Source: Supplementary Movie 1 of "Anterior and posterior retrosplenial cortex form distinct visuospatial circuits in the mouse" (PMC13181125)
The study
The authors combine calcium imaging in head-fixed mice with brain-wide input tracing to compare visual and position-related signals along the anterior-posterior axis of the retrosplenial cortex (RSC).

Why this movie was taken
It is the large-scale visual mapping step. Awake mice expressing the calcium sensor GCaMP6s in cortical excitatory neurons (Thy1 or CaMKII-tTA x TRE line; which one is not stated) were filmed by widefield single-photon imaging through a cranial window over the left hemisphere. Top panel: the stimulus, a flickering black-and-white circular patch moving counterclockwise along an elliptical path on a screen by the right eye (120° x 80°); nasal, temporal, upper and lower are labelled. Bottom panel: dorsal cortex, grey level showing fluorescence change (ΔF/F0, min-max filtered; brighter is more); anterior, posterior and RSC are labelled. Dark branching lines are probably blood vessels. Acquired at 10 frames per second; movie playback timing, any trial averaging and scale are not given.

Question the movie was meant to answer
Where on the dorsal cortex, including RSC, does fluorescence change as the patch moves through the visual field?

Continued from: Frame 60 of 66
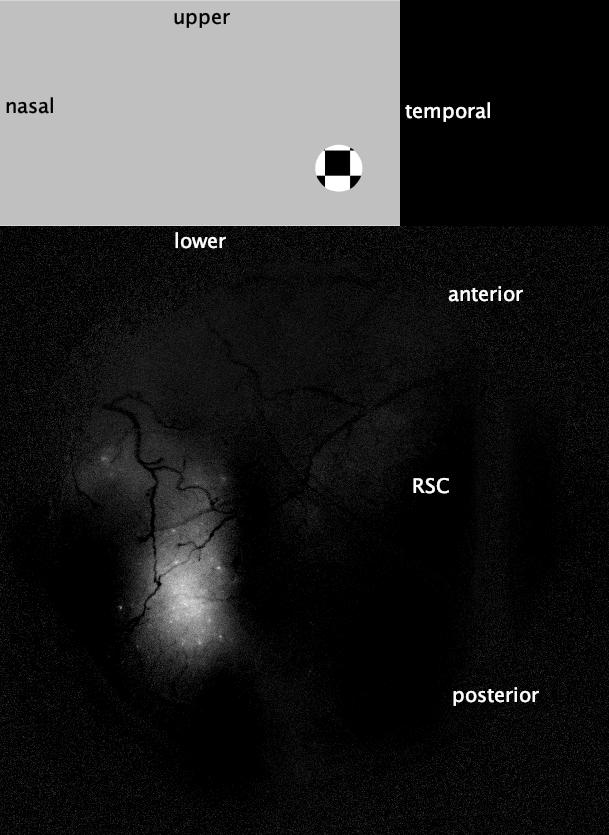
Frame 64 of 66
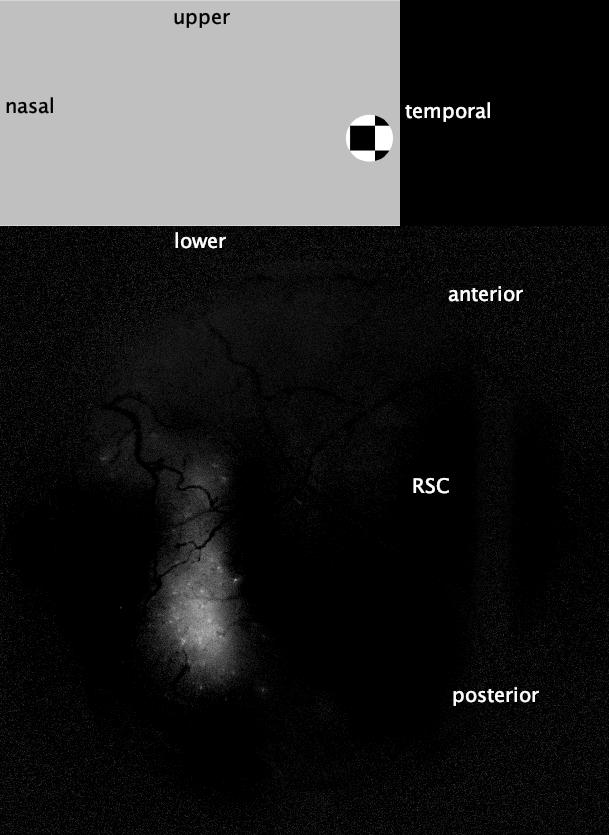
Excitation continues posteriorly through V1, with a smaller medial step, as the patch climbs toward mid-height at the temporal edge. The calcium peak dims gradually while the lateral flank falls to the display floor, as expected when neurons for lower, more nasal positions lose drive and clear calcium. With the patch almost back where the movie began, the active cortex again forms an elongated domain strongest posteriorly. That return supports a visual map rather than spontaneous drift.

The medial edge of the active zone advances slightly at its posterior end but stays put farther anteriorly, even with the patch near its temporal extreme. This strengthens the case that the fixed stretch is V1's medial border, although suppression or blood absorption remains possible.

A separate signal persists at the domain's anterior end, close to where the anterior spot lay at the start, and barely dims as the V1 peak leaves and the cortex between them fades faster. That fits the same higher visual area returning to temporal positions better than slow decay in V1. The anterolateral patch fades, and RSC stays undetectable.

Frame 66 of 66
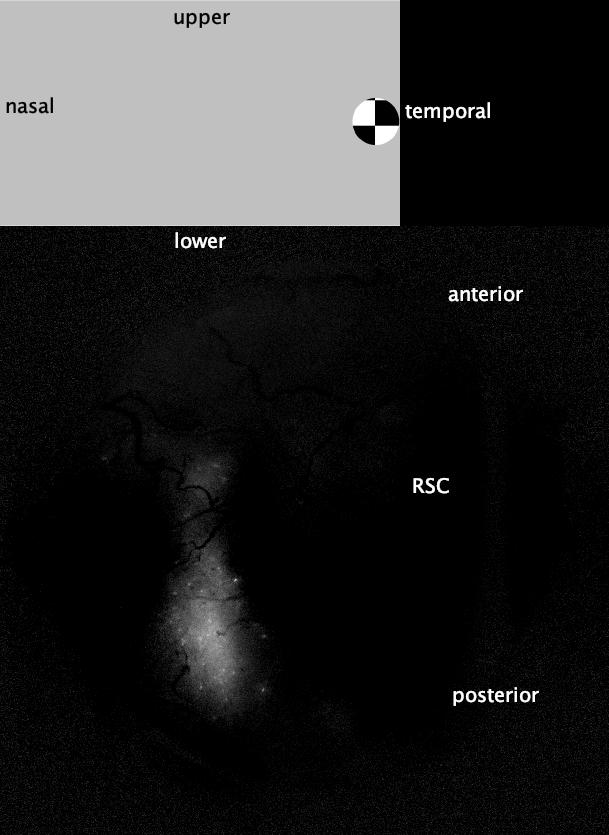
V1 completes the circuit through its map as the patch reaches the temporal edge near mid-height, one small step short of where the movie began. The calcium peak moves a little farther posteriorly and medially, and the lateral flank keeps retreating, so neurons for higher, more temporal positions gain drive as those for lower, more nasal ones clear calcium. The active zone again resembles the opening frame's elongated domain, but its peak is nearly twice as bright and lies more anteriorly. The cycle therefore does not close exactly, perhaps because calcium from the lower-field positions lingers, or because responses or processing differ between the two ends of the movie.

The anterior end stays lit while the cortex between it and the V1 peak narrows and dims. It lies close to the opening frame's anterior spot, so it is probably that higher visual area, not a trailing V1 signal. The anterolateral patch is nearly gone.

A very faint signal appears posteromedial to V1, but lateral to the possible posterior RSC domain seen earlier, and it barely clears the display floor. It may be a medial visual area rather than RSC. Cortex at the RSC label stays undetectable. Its main activity came with nasal stimulation; one displayed cycle, with any averaging unstated, cannot separate position preference from arousal or movement.

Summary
The right eye's retina drives left thalamus and V1, which feed higher visual areas and, partly indirectly, RSC. Spiking loads excitatory neurons with calcium, so GCaMP6s reports slowly decaying population activity. Times are frame numbers, since seconds per frame are not given.

With the patch temporal (frames 1–8), posterior probable V1 was active and strengthened, and a posteromedial domain, possibly posterior RSC, joined it. As the patch crossed the upper field (17–26), V1 signal faded posteriorly and reappeared far laterally, while two putative higher visual domains converged. With the patch nasal, cortex at the RSC label brightened, as did a strip across the midline; both peaked at about frames 34–36, fell to a third by 47 and were gone by about 60. Lateral visual cortex meanwhile strengthened, and its peak travelled anteriorly, then medially through the lower field (36–56). Cortex far anterior to the visual areas brightened diffusely, most at about 50–56. The V1 peak turned posteriorly as the patch rose (60–66), approaching the opening pattern but brighter and more anterior. This orderly circuit, around a V1 centre that never lit strongly and that the patch's path does not cross, fits V1's known map.

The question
The movie answers this partly. For visual cortex it is clear: fluorescence changes first in posterior probable V1 (frames 1–8), far laterally for nasal positions (26–40), then medially and posteriorly through the lower field back to the temporal edge (44–66). Separate domains, probably higher visual areas, also respond.

For RSC the answer is weaker. Possible posterior RSC lights up for upper temporal positions (8–17) and shifts toward the midline as the patch moves nasally; signal then extends anteriorly, reaching the RSC label mainly for nasal positions (about 28–43). In other mice, caudal RSC maps nasal space near the midline and temporal space laterally [PMC7438634], which this order fits. One displayed cycle, bilateral signal and no behavioural record still leave true position preference unproven.

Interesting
1. The strip across the midline, probably right RSC, rises and falls with left RSC (28–56). This could mean callosal coupling, left-eye input or arousal. I am confident of the parallel change but not its cause. Cover the left eye, randomise patch positions while tracking pupil and running, and silence one RSC.

2. The anterior higher visual focus probably traces its own small closed loop in one cycle: medially, posteriorly to merge with the medial domain (17–26), laterally (32–47), then anteriorly again. It circles in the same sense as V1, as expected if it is AM; in other mice AM has the opposite map orientation to its neighbours PM and RL [PMC5218535], which would also explain the opposite shifts of the merging domains. I am moderately sure, because V1 light spreads over it late (53–60). Visual field-sign mapping, then two-photon receptive-field mapping, would test this.

3. Vessels shift from brighter than their surroundings while the patch is upper or nasal to darker late in the cycle (about 52–66 over lateral cortex), well beyond active V1. Brightening tissue explains part at first, but the vessels then darken outright. Dilation may be lagging earlier activity or following arousal, and blood absorption could exaggerate calcium decline. I am sure of the shift and unsure of its source. Measure vessel diameter and intrinsic reflectance, and compare calcium-independent excitation or GFP mice.

